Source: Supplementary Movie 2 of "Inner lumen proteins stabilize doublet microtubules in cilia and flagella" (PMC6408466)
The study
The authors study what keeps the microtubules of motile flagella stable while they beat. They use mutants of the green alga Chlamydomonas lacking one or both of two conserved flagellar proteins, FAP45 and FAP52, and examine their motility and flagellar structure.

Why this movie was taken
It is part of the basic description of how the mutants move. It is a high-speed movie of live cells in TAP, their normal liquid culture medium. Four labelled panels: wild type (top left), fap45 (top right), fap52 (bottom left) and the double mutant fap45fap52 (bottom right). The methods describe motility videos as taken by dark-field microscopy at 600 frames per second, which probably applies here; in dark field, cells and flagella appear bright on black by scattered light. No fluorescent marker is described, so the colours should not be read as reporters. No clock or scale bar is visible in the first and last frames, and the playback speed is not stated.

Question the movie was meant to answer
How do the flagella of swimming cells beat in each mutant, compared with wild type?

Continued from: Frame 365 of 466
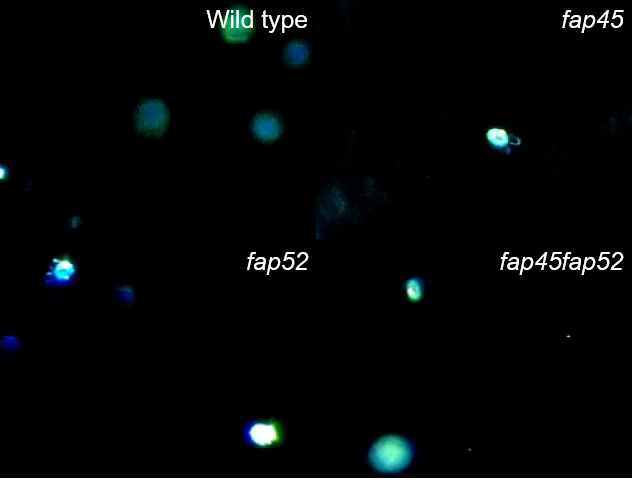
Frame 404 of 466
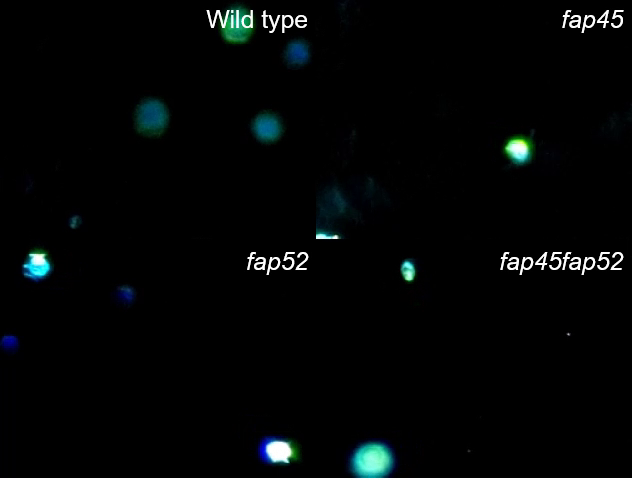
The double mutant is completing fewer beats than either single mutant while gaining at least as much ground with each. Its focused cell lunges, slips back as a thin flagellum reappears ahead, and lunges again three times over these 39 frames, starting and ending just after a power stroke. That makes about 13 frames per beat with phase matched, and the blurred double mutant takes 12–13. Both fap52 cells need about 10 and the focused fap45 cell 10–11: in the upper fap52 cell, the flagella fold, vanish alongside the body, reach ahead and fold again.

The double mutant therefore covers roughly a quarter less ground than the upper fap52 cell, about what the difference in beat number predicts. Doublets missing both braces may slow bend reversal without weakening the stroke, though only two individuals have been timed.

The focused wild-type cell has left view. The blurred wild-type cells stay put, probably attached to the chamber or not swimming, so they cannot serve as controls.

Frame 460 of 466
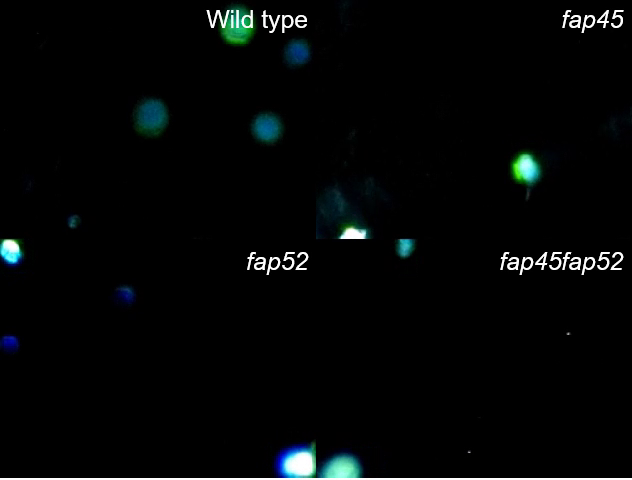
The double-mutant cell keeps beating at its slow rhythm with doublets that lack both FAP45 and FAP52, right up to the point where it is leaving view. It lunges about every 13 frames, four times over the interval, slipping back between lunges with a flagellum repeatedly extended ahead. The upper and lower fap52 cells lunge about every 10 and 9–10 frames, and the focused fap45 cell every 10–11, so the separation persists to the end.

The second, blurred double-mutant cell also holds about 12–13 frames per beat. While it and the upper fap52 cell are both well inside the field, it moves about a fifth more slowly. Later the field edges cut into the bright fap52 cells and both double mutants, so their final distances are not comparable. The focused fap45 cell gains least, partly because its image is held still for the last few frames, and partly because it is blurring, probably swimming out of the focal plane.

No flagellum visibly fails. Any bracing role of these proteins appears here as a modest but consistent slowing, and with no swimming wild-type cell left, the comparison ends there.

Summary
Each Chlamydomonas cell pulls itself forward with two anterior flagella. Dynein slides the doublet microtubules and the axoneme turns this sliding into bends: a sweeping power stroke, then a looped recovery with a backslip of roughly a quarter to a third of the lunge. If 600 frames per second applies, the movie covers about 0.78 s and some 35–50 beats per cell.

Flagella or coordinated strokes appeared in all four strains by frame 82. Timed from lunge to lunge, wild type took 9.6 frames per beat (about 63 Hz; one cell, leaving by about frame 365), fap52 9.5 and 9.9 (63 and 61 Hz), fap45 10.5 and 10.7 (57 and 56 Hz), and the double mutant 12.5 and 12.9 (48 and 46 Hz). "The focused double-mutant cell" was two individuals: one blurs and the other sharpens around frames 158–183. Both were slow throughout. They swam about 17–20% slower than wild type, and about 7–16% slower than the single mutants, assuming equal magnification, while advancing at least as far per beat. No flagellum visibly failed.

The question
In all three mutants, paired flagella beat a recognisable breaststroke: loops in fap52 (frame 127) and the double mutant (163, 175), wide spread in fap45 (221, 240) and fap52 (305), and straight power-stroke flagella in the double mutant (82). fap52 matches wild type, fap45 is about 10% slower, and the double mutant takes about a third longer per beat, with similar advance per beat. This fits partial redundancy. The authors nevertheless described beating in this movie as normal (peer-review reply), and with one or two cells per strain the difference could reflect individuals, strain background, temperature or unequal recording rates between panels; a wrong rate would slow beat and swimming together while leaving advance per beat unchanged. Subtle waveform changes and doublet stability cannot be judged here.

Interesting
First, the double mutant loses rhythm, not stroke effectiveness. Forward and backward phases are both stretched by about a third, so no single step of the beat is stalled. Softer doublets might slow force build-up; alternatively, the mutants are reported to carry less of the inner-arm dynein b (PMC7606486). Confidence in the slowing of these two cells is high, in its cause low. Timing many cells recorded together at a stated rate, with rescue by each gene, would test it.

Second, the rhythm is steady. Successive beats in one cell vary by only about 4–6%, including measurement error, and the double mutant is about as regular as wild type. Losing both proteins therefore does not visibly make the oscillator erratic over 0.7 s. Long recordings of pipette-held cells would show whether slow fluctuations differ.

Third, flagella without FAP45 (frames 257, 365) or without both proteins (163, 175) fold into tight loops and recover in ordinary medium. Load may be what exposes the defect: in the paper's Ficoll movie, about half of tracked wild-type cells kept moving but only about 4% of double-mutant cells did. High-speed recording in graded viscosity, followed by electron microscopy of B-tubules, could show whether the beat fails because doublets are damaged or because force falls short.

